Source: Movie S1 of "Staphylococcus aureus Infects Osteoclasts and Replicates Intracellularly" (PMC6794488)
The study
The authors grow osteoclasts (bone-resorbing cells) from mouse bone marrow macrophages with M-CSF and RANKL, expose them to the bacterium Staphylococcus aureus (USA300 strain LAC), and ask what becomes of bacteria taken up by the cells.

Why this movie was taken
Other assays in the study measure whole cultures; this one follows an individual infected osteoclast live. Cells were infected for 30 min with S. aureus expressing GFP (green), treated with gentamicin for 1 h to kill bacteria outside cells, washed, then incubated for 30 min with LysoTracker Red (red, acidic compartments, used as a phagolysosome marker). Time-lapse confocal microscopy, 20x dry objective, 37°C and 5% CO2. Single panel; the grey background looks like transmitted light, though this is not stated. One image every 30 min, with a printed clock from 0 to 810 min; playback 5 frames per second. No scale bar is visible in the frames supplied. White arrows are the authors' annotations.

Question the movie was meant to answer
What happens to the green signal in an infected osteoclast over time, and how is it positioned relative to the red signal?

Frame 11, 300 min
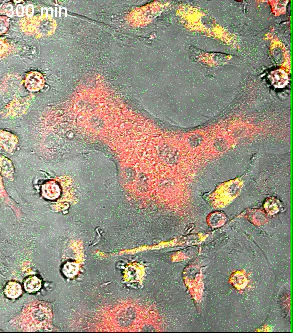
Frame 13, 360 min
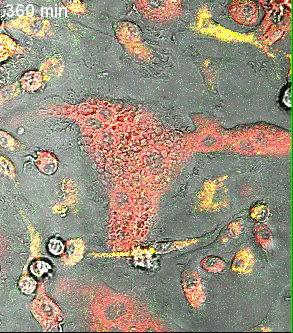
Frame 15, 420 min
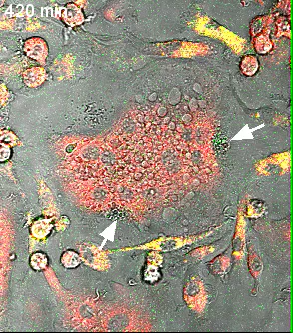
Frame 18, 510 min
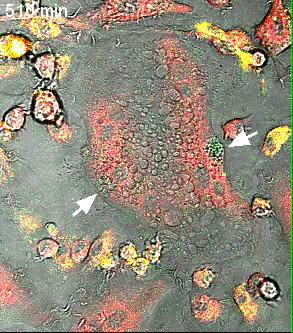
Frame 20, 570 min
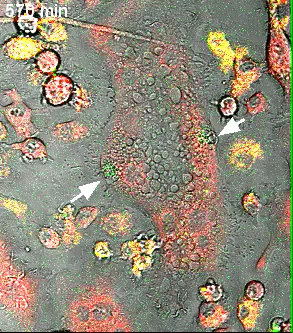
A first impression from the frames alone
Dark granules lie in or over acidic cytoplasm without GFP, leave it, and become GFP-positive about 2 h later: possible relief of acid quenching of GFP. Frames: at 390 min granules at this margin carry about as much LysoTracker as the surrounding cytoplasm. At 420-450 min they form a dark cluster that is LysoTracker-poor and has no GFP above background. They fade at 480-510 min, show a faint GFP strip at 540 min and are clearly GFP-positive and compact at 570 min. Established: many GFP variants dim at low pH, and phagolysosomes are acidic. Inference: besides growth or focus, bacteria may have been present but dim in or just out of an acidic compartment, then brightened as pH or metabolism recovered. If so, GFP marks only part of the bacterial population, and GFP/LysoTracker separation is partly built into the reporter. Against this, bacteria buffer their own cytoplasm, GFP lagged well behind the loss of LysoTracker, and one GFP body lay within acidic cytoplasm at 420 min.

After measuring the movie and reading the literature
Bacterial cluster gains green glow late in osteoclast
In one cluster in one infected bone-resorbing cell, a patch of dark granules barely stained by the acid dye shows little green bacterial signal, and green appears at that margin about two hours later; the movie cannot show that acidity had been hiding the green.

The acid explanation cannot be tested on this file: there is no pH reporter, acid-stable marker, z-stack or neutralisation, and no second movie. All below concerns 1 of 2 arrowed clusters in 1 osteoclast.

What is seen. At 420 min the lower-left cluster, C2, is a crisp patch of dark granules with no GFP above LysoTracker-matched background (+1.9, MAD 4.4), while C1 in the same frame is clearly green (+27). A quarter of C2's later signal, added to those pixels, is recovered. C2 is also modestly poorer in LysoTracker than cytoplasm at the same depth from the margin, in the lowest 7-8% at 420 and 2-3% at 450 min. At 450-480 min a weak green signal is borderline (about +10). Integrated GFP stays within noise to 510 min, then steps from 0.5k to 5.5k at 540 (about 3 SD) and is 6.1k at 570. The bright body at 570 min is therefore largely gathered signal.

What is not established. The 390-min granules are not distinctive: three other patches are about as dark and as red-embedded, and their fate was not tracked. That the granules at 420 min and the green body at 570 min are one object is inferred; the cell turns and contrast at C2 fades between them.

Acid relief fits poorly. LysoTracker is low about 120 min before green appears, and when green appears at 540 min the strip is not LysoTracker-poor for its depth (rank 0.34-0.41). That last result also counts against a vacuole that excludes the dye throughout, part of my own reading. The dye was loaded once before imaging, so it is a weak pH record. The reporter, sfGFP, is pH-sensitive in one published table, so quenching stays possible; bacterial pH is unmeasured. Fig. 5 overlap of GFP with LysoTracker is in fixed cells and cannot settle it.

Best account: few, dim or out-of-section bacteria later become detectable by growth, movement and gathering. Against it, the 420-min granules are crisp and the step looks abrupt for growth, although noise allows about a doubling. A separate object arriving is the main rival; a green body on the left at 420 min, not clearly seen at 450-510, is an unlinked candidate.

The source paper reports late green in vacuoles, and its Fig. 4A arrows this site at 480 min with little green and at 570 with green. Nearest caution in print: GFP marks only some ingested S. aureus in neutrophils, through oxidative bleaching. What remains new is a GFP-dark phase in one cluster, without a cause.

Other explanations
1. The 390-450 min granules are host vesicles and the 540-570 green body is a different object (about 20%). For: similar dark granules elsewhere without a matching green cluster; Fig. 4A osteoclast 2 has black GFP-negative vesicles beside a green cluster; the left green body of 420 min is a possible source (unlinked). Against: authors' arrows treat C2 as one object; no other compact, low-red, isolated green body was seen approaching at 450-510.
2. Relief of acid quenching (about 7%). For: abrupt step (about 3 SD); reporter is sfGFP, pKa 6.9 in one paper's table. Against: LysoTracker is already low at 420 while integrated GFP stays within noise until 540, 120 min later; it is not low at 540 when green appears, the reverse of the expected order; bacterial cytoplasmic pH unknown; dye loaded once, so loss need not mean pH rise.
3. Delayed expression or recovery from oxidative bleaching (about 5%). For: ROS-dependent loss of S. aureus GFP in neutrophils. Against: no evidence here.
4. Display, bleed-through or clipping (about 3%). Against: implant test and C1 control.

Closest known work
Nearest: PMC6794488 (source; opened): same cell and cluster, late green in vacuoles. Left as new: only a dark, LysoTracker-poor, GFP-dark phase at 420 min in 1 of 2 clusters, and no mechanism.
PMC9900177 (passages opened): S. aureus GFP is lost by ROS/HOCl in neutrophils while ATTO647N persists, so GFP marks only part of ingested bacteria; differs in cell, mechanism and direction (loss, not recovery).
PMC6050959 (passages opened): S. aureus replicates in LysoTracker-positive macrophage vacuoles, imaged live with mCherry; no GFP recovery in passages read.
PMC6299164 (passages opened): GFP plus proliferation dye; says LysoTracker should be applied immediately before imaging.
PMC12535197 (passages opened): sfGFP pH dependence, not bacterial.
Eight searches returned no osteoclast report of GFP dequenching.

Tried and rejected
G minus max(R,B): rejected, red cytoplasm drives it negative. Linear unmixing map: picture only. Peak-seeking within 9 px: jumped onto red cytoplasm for C2 at 420. Simple clipping artefact: rejected by implants. Edge effect as the whole reason for low LysoTracker at 420-450: not favoured by depth matching, though the margin is modest. Field-wide mean G-B drifts from about 20 to 16 with no step large enough to explain C2, and C2 is measured against same-frame controls. Fig. 5 overlap as evidence against quenching: set aside, cells fixed. Corrected from my first version: 'at least four' other dark patches is three, their fate was not tracked, and C2/C1 are the darkest pair only at 420-450.

